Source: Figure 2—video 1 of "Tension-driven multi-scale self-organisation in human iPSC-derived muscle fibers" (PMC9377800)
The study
The authors differentiate myogenic precursors made from human induced pluripotent stem cells into muscle fibers on a flat, unpatterned, Matrigel-coated surface, and study how the tissue, the fibers and their sarcomeres become organised.

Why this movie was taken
Fixed cultures had been used to map myofiber bundles at different days; here a whole small culture well is followed live. It is label-free phase contrast of living cells in differentiation medium, with no perturbation described. The line is probably NCRM-1 (not stated for this movie). The coloured shading was added by the authors: each colour marks one bundle chosen for tracking. The caption describes an upper panel (shaded originals) and a lower panel coloured by fiber orientation (OrientationJ), but the first and last frames show only one shaded full-well view, so the layout is unsure. One frame per 30 min for 74 h; the exact culture day at the start is not stated. The scale bar is printed as 100 µm, while the caption says 200 µm.

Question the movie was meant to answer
How do individual myofiber bundles, and their positions relative to neighbouring bundles, behave over time during differentiation?

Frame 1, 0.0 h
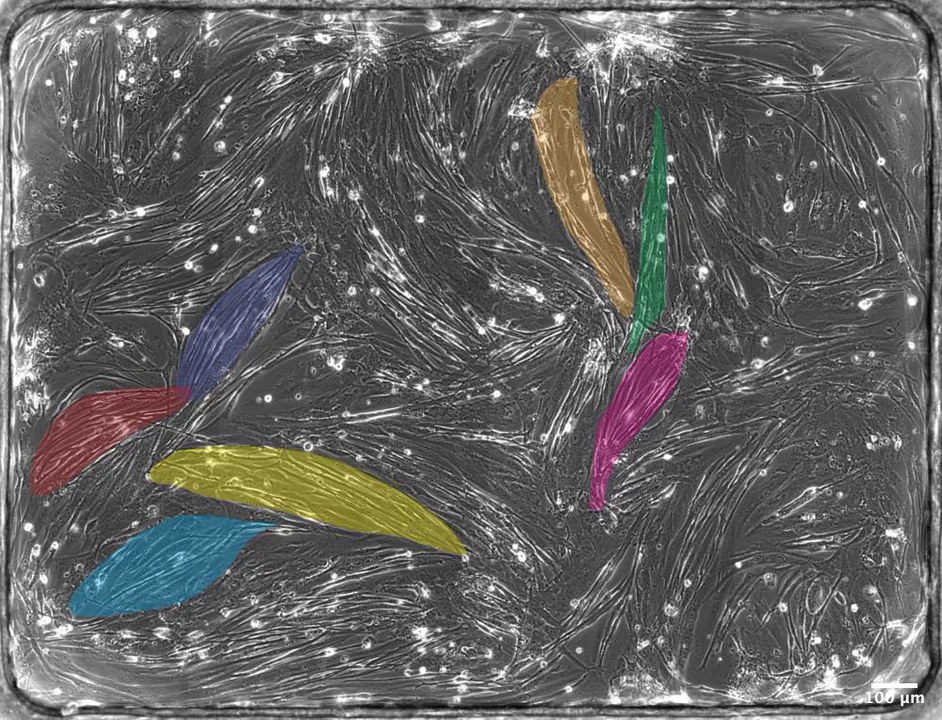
Human muscle precursors are building tissue here without a template: on flat Matrigel they leave the cell cycle, fuse into long multinucleated myotubes and assemble sarcomeres. In developing fly muscle, fiber ends are held by integrin-based attachments that experience high tension (PMC6453563); if human fibers in culture work alike, actomyosin pulling at one end must be balanced by whatever holds the other. The experiment asks whether bundles of such fibers keep their places as tension builds, or slide, merge and reorient together.

The culture is already well into differentiation. Most of the well is filled with thin, elongated, phase-bright cells, many probably fused, although nuclei and sarcomeres cannot be resolved here. Neighbouring fibers run parallel in bundles, but each bundle has its own heading and many curve, so order is local and the well has no common axis. Several bundles taper and meet end to end: three of the tracked ones converge near one compact, bright node, where fibers from several directions also gather. Such nodes are probably shared attachment sites, a guess that later movement can test. Scattered round, bright cells are probably dying or loosely attached, though some could be dividing precursors. A single frame cannot show whether the fibers are under tension.

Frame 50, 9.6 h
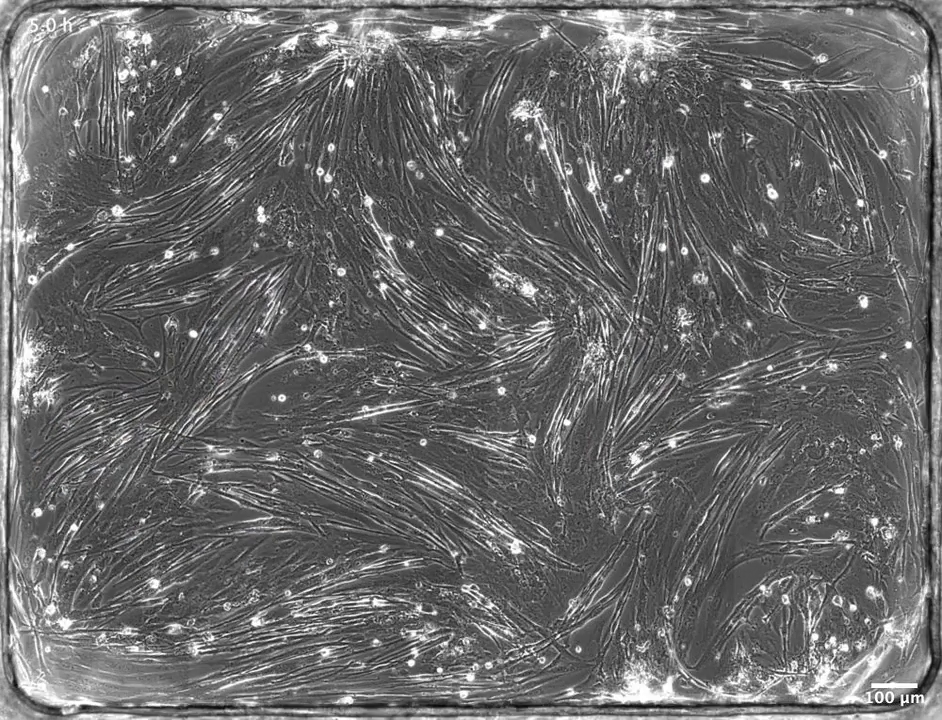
The bundles largely keep their places while the fibers inside them become more orderly. The on-frame clock reads 5.0 h, so this is a short interval. The tapered tips of several tracked bundles still lie almost where they were outlined, and the three bundles around the shared node still meet there. That fits firm anchorage at the tips, though it does not prove it, because unloaded fibers could also stay put for five hours.

Within this stable layout, many fibers look straighter and more closely parallel, most clearly in the fan below the upper well edge and in the long bundle crossing the lower half. Below that long arched bundle, thin fibers also begin to cross the gap toward the tracked bundle beneath it, so free space between bundles is being occupied by fibers with the same heading. Growing actomyosin tension between fixed ends probably takes up slack, though further fusion or side-by-side adhesion could also align fibers, and focus may add to the sharper look. Many of the round, bright cells shift, appear or vanish between neighbouring views, so loosely attached cells move or detach much more readily than the fiber network.

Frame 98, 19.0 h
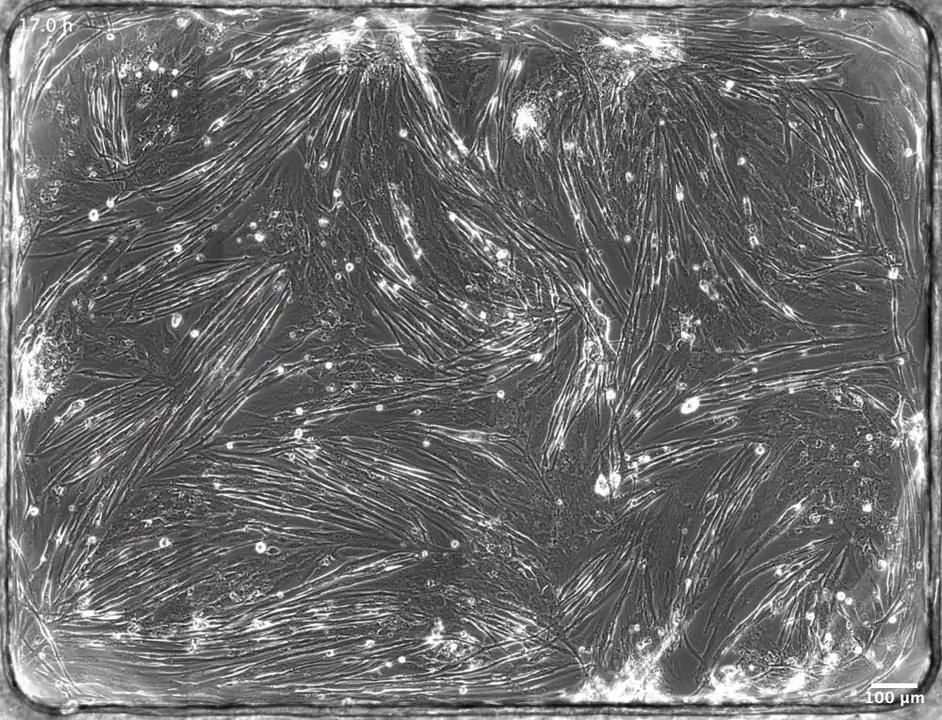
Neighbouring bundles begin to slide or grow past one another during these 12 h (5.0 to 17.0 h on the frame clock), while their bulk stays roughly where it was. On the left, the diagonal pair first met tip to tip; now fibers continuing the upper member run down the flank of the lower one toward the well corner, so two ends overlap along a sharp, oblique border. The gap between the arched bundle and the one beneath it narrows as aligned fibers fill it, and the middle central bundle becomes continuous with fibers reaching the node below the centre. Elongation at fiber tips would produce this, as would sliding, fusion or recruitment of fibers into the gaps.

Elsewhere fibers give way. At the upper end of the curved central bundle, slender strands become short, thick, bright pieces with blunt ends, probably having let go at one tip and contracted. That fits fibers under tension, though dying fibers could also shrink. The cell clump below the upper edge rounds up and loses its fibers, another compacts at the lower central node, and a fiber at the central junction kinks. Two strands near the upper edge brighten and come together in a V. Losing these fibers does not make the surrounding bundles collapse.

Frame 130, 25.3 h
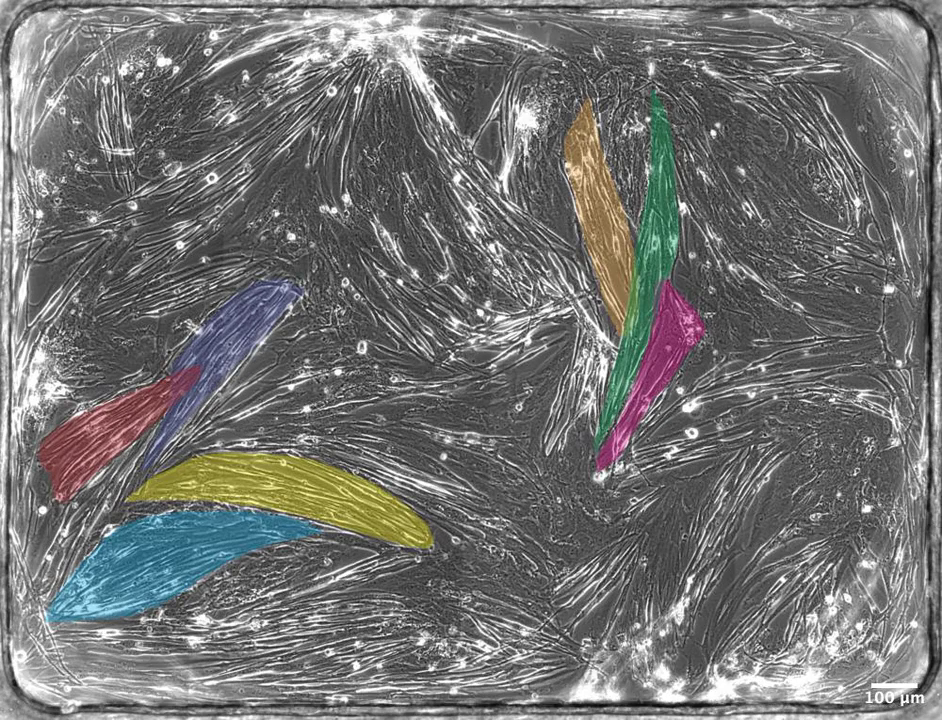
The tracked bundles now lie partly side by side where they began end to end. The authors' outlines return, on the view at 24.5 h of the frame clock: the middle central bundle is nearly half as long again as at the start and runs down the flank of its right-hand neighbour, the tips of the left diagonal pair overlap, and the arched bundle almost touches the one beneath it. Much of this was already under way at 17.0 h; since then both lower-left bundles have also come to converge on one point at their inner ends. Probably fiber tips extend along neighbouring fibers, but joining or sliding of staggered fibers would look the same.

Two central bundles taper to the node below the centre even as most of the bright clump there disappears, so their tips are probably held by matrix or neighbouring fibers rather than by that clump.

Near the upper edge, the strand running down from the large attachment mass becomes a thicker, brighter cord. The strand beside it that met it in a V keeps only a thin connection by the end. Contraction probably gathers fibers in the cord, though piled-up cells could also brighten it. The neighbouring edge clump largely disappears, probably by detaching, without the tracked bundles beneath it collapsing. Tension itself remains unmeasured.

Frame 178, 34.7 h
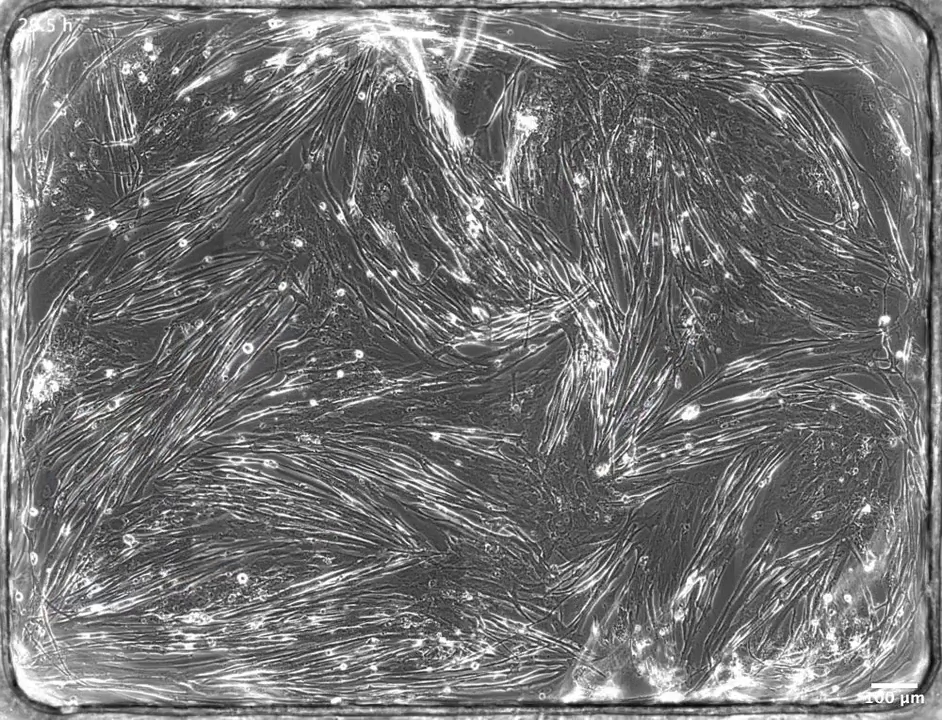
The bundles change little in place over these 5 h (24.5 h in the shaded view, which is held, to 29.5 h on the frame clock), while contraction concentrates in poorly balanced tissue at the well edge.

At the inner end of the lower-left pair, fibers of the long arched bundle and of the bundle beneath it meet at one sharp, stationary point. Two groups arriving at different angles without displacing it suggests a shared attachment site where their pulls are balanced, although matrix anchorage alone could also hold it.

Near the upper edge, the cord below the attachment mass becomes markedly thicker, brighter and less sharp over the last few hours, its brightest area growing by about two thirds. Its fibers are probably contracting into a rope and partly lifting off the Matrigel, a stronger case than cell pile-up alone. By the end, blurred strands also descend from the wall just beside it, as if further tissue were being pulled up out of the focal plane. The finer fibers continuing below the cord stay aligned, so the disturbance remains local. Granular debris at the broad upper end of the right-hand central bundle probably marks dying cells; its tapered end still holds.

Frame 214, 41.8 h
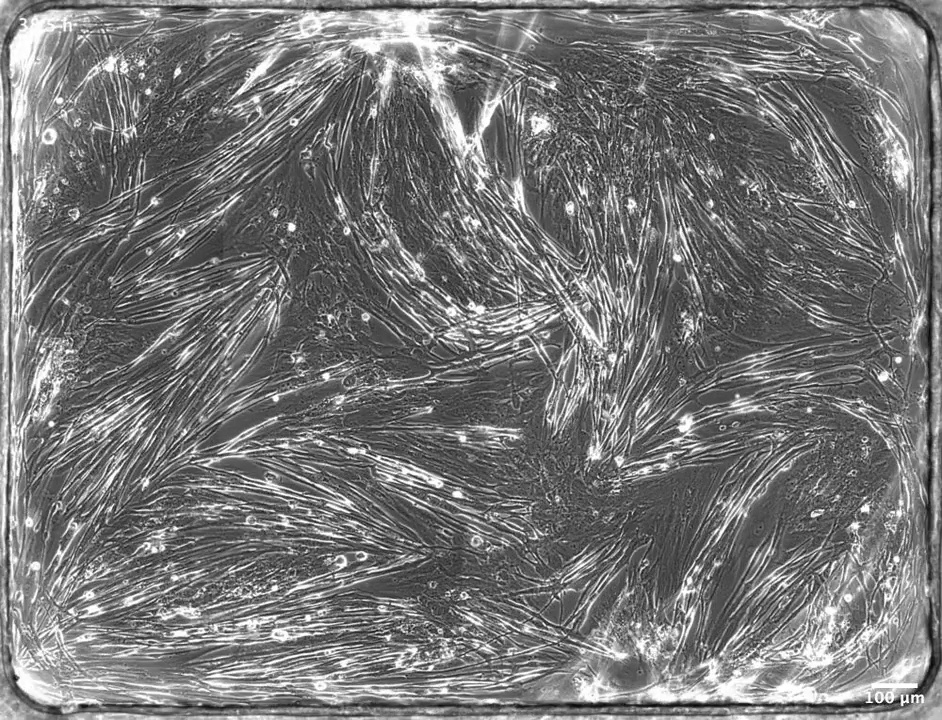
Bundles align further along their flanks over about 9 h (29.5 to 38.5 h on the frame clock), while contraction gathers fibers near the upper edge. In the left diagonal pair, fibers of the lower-left member reach farther along their partner toward its upper tip, so the once oblique border is becoming a long side contact.

Beside the cord, strands descending from the upper wall become brighter and join it at a sharp V by about 37 h, its apex continuous with the diagonal bundle below. The earlier V had come apart, so this is a new connection. The cord has not torn loose; it probably pulls on the diagonal bundle through the apex, and the bundle's bulk stays on its path.

At the broad end of the right-hand central bundle the granular debris remains, while straight, parallel fibers run beside it, so cell death there has not broken up the bundle. On the free side of the central junction, a few short, thick fibers appear fairly abruptly at about 35 to 37 h, at an angle to their neighbours, as if released at one end and recoiling, though refocusing could also expose them.

The sharp meeting point in the lower left and the tapered node below the centre barely move. Local release thus does not spread, consistent with many independent anchorages sharing the load.

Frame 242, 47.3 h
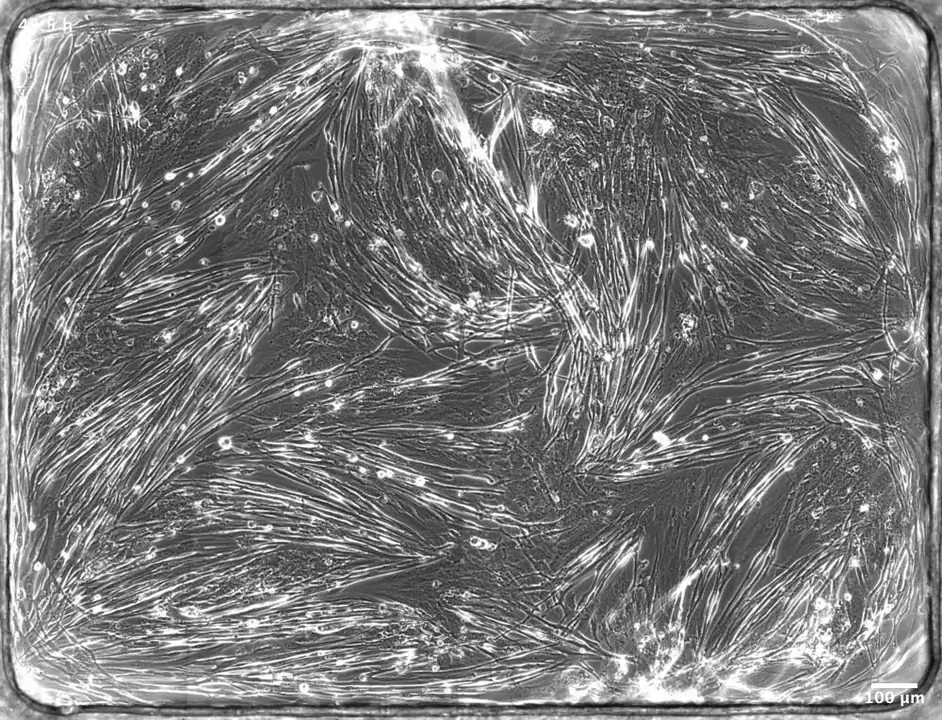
Most bundles keep their headings and neighbours over these 7 h (38.5 to 45.5 h on the frame clock), but their anchorages are not equally permanent. At the node below the centre, the remaining bright material disperses, and the tapered tip of the right-hand arched bundle comes to lie farther toward the left side of the well, although that bundle and the central one still meet there. The node probably adapts as tips re-anchor or fibers extend.

Near the upper edge, the strand forming the free arm of the V loses its continuation toward the wall and becomes a shorter, broad, frayed branch, while the main cord stays bright and continuous with the diagonal bundle. One support has probably given way without breaking the main line of pull. At the right wall the opposite happens: fiber tips from several bundles begin to converge on one bright point, probably a new shared attachment, although accumulating cells could also brighten it.

In the curved bundle, a few short, straight fibers lie across its axis; one was already there as a thin line, others brighten around mid-interval, probably after release or displacement, though overlying fibers could have come into focus. The ring-like clump at the lower edge opens and reorganises into bright strands, while the meeting point in the lower left shifts only slightly.

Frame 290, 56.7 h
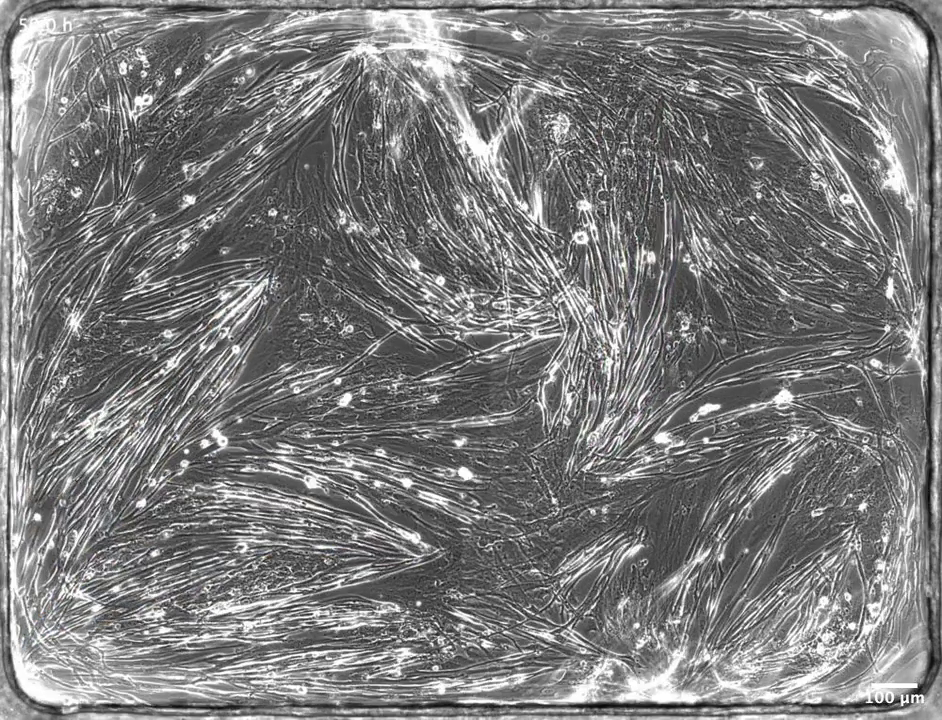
The left bundles have become long side-by-side spindles. The outlines return at 48.0 h, within this 4.5 h interval (45.5 to 50.0 h on the frame clock), and they differ from those at 24.5 h: the lower-left member of the diagonal pair is nearly twice as long and lies along its partner almost to the shared upper tip. The arched bundle and the one beneath it now touch along most of their length and taper to the same inner point. The right-hand central bundle has also extended upward along the middle one. Tip growth, sliding and end-to-end joining could each do this.

Within this layout, fibers gather at the ends. The upper tip of the left diagonal pair briefly shows kinked, bright pieces, then becomes a narrower, straighter point, probably because weak or dying fibers let go there while the rest are drawn together.

Fibers on the free side of the central junction, fairly straight before, now bow into loose loops. They have probably lost load at one end and buckled, while the bundle beside them stays straight. The short fibers lying across the curved bundle shift and fade, though not all have gone, so they were probably loosely held. The upper cord stays bright and the V apex stays put, and the point at the right wall still gathers fibers, so these anchorages hold.

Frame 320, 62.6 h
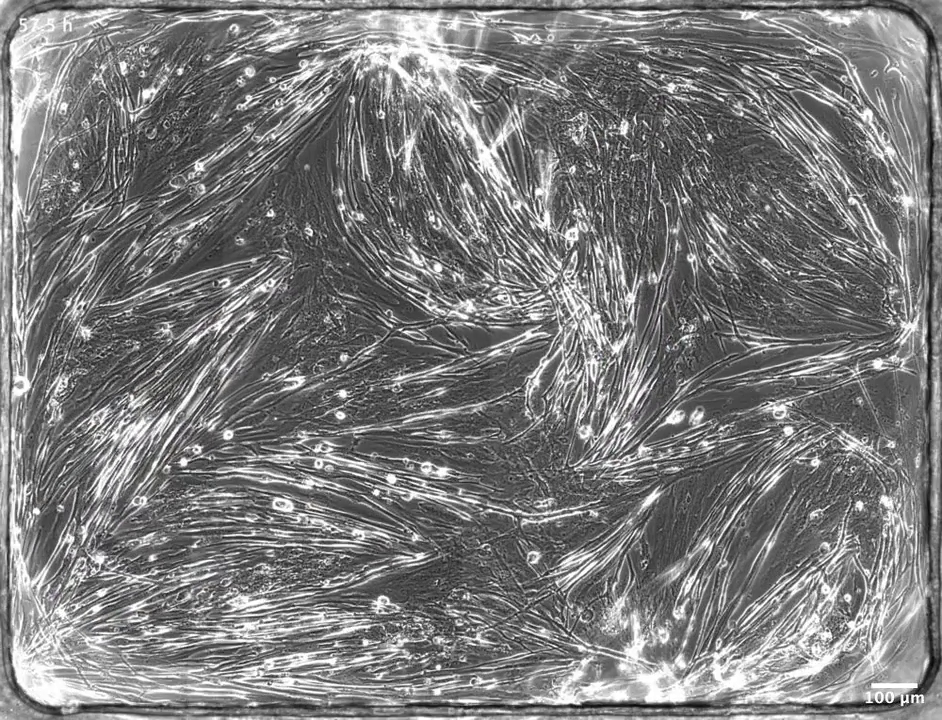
Most tracked bundles still keep their headings and neighbours (50.0 to 57.5 h on the frame clock), while load is probably being redistributed at their ends. Just below the central junction, fibers continuing the diagonal bundle progressively become thick, bright and closely packed, with several ending bluntly among the central bundle's fibers. They have probably shortened and piled up after losing distal hold, though overlap alone could also brighten them. The loose fibers beside them gather into a thick, kinked piece, then bow again, so they still look unloaded.

Anchorage also appears to be rebuilt. Below the central node, a short, blunt bundle narrows to a point farther up and to the right, as if its tips extended and found a shared attachment. A long strand from the left bundles gradually spans the disordered gap beside it, by elongation, fusion or end-to-end joining.

Fibers reaching the lower left corner converge on a brightening mass, probably another contractile gathering site. The upper V thins, but its apex holds.

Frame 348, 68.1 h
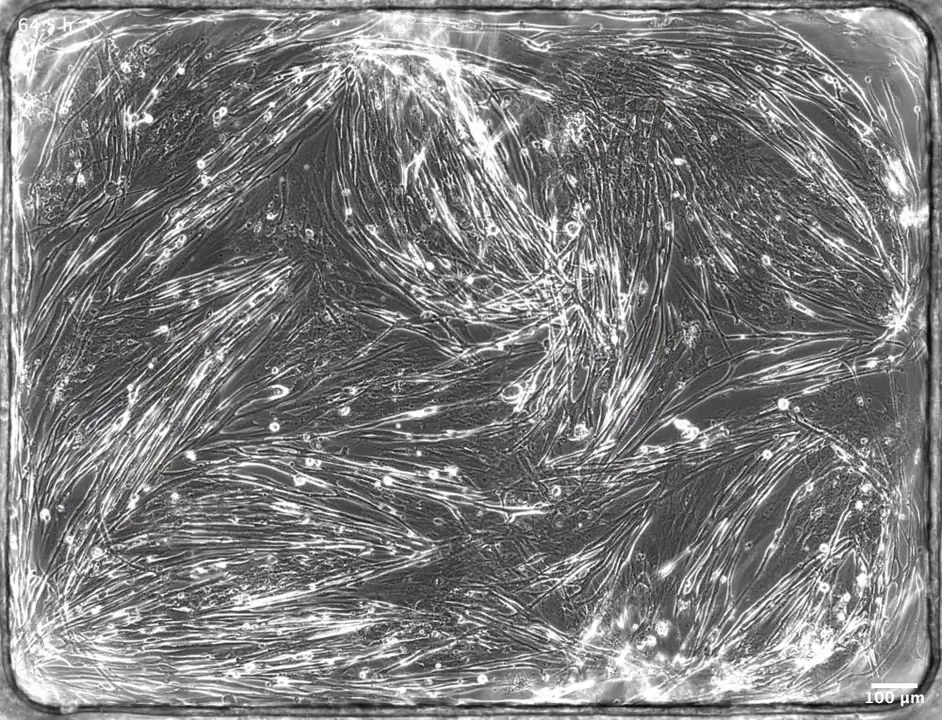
Most bundles still keep their headings and neighbours over 7 h (57.5 to 64.5 h on the frame clock), while several end connections loosen and others hold. Near the upper edge, the free arm of the V shortens and the apex becomes less distinct, but the main cord stays bright, so the chief line of pull persists with less side support. The fan beneath it does not collapse, probably because many fibers also reach the attachment mass separately.

The rebuilt anchorages prove short-lived: the short bundle below the central node loses its bright tip around mid-interval and frays, and the long strand spanning the gap no longer reaches as far. Their new attachments were probably weak, though a focus change could also soften the tip.

At the central node, the tapered end spreads away from the right wall, probably as tips slip or extend. At that wall, fibers from several bundles stay gathered at their shared point, whose brightness fluctuates without a clear net gain, so it holds rather than visibly strengthens. The lower-left meeting point keeps its place, but a few fibers begin to thread past it toward the well centre, so it no longer stops every tip.

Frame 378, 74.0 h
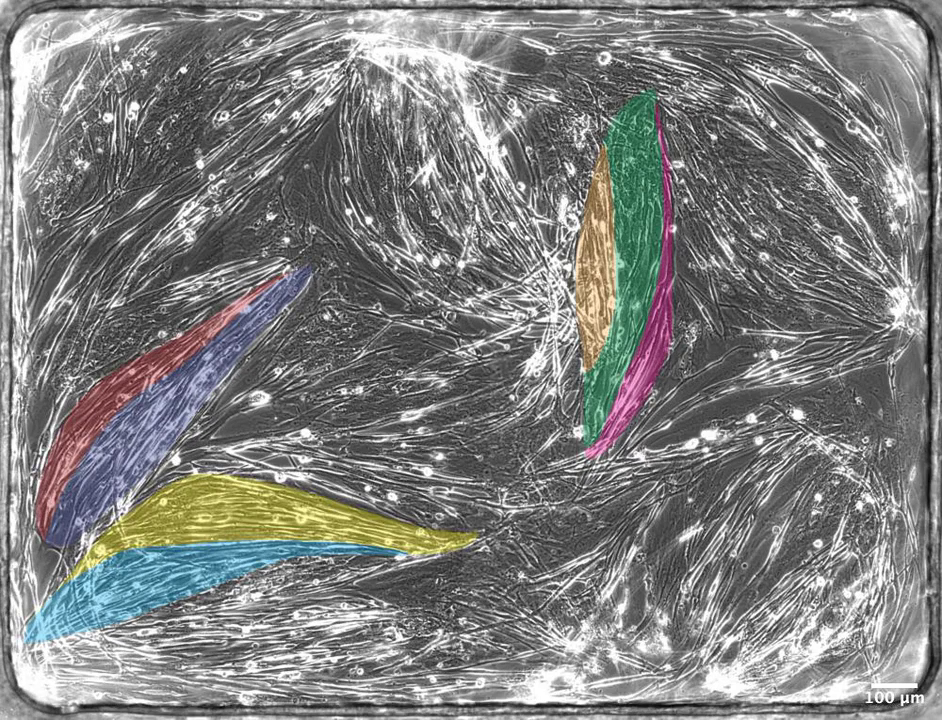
The tissue ends with its bundles in the same neighbour order but in side-by-side rather than end-to-end contact (64.5 to 71.5 h on the frame clock, where the final shaded view is drawn). The left diagonal pair lies flank to flank and keeps its pointed tip while loose cells on it come and go, and the arched bundle lies against the one beneath it along most of its length. The right-hand central bundle is nearly half as long again as at 48.0 h and follows the middle one almost to its upper end; the middle one is wider and the left one thinner and no longer. Bundles thus lengthen and pack along one another, with much of the change at their ends.

Those ends remain unequal. In the final outlines, two central bundles taper to the central node and the third stops short beside them; the arched bundle's tip now runs well past its neighbour's, so their meeting point was adjustable. At the right wall, the convergence point brightens and thickens, supporting contractile gathering, though cells could also accumulate. Below the V, the upper cord thickens and brightens, then dims again late; reversible tension or a focus change could do this.

Together this fits bundles aligning under balanced tension among many anchorages, which only force measurement or cutting could prove.

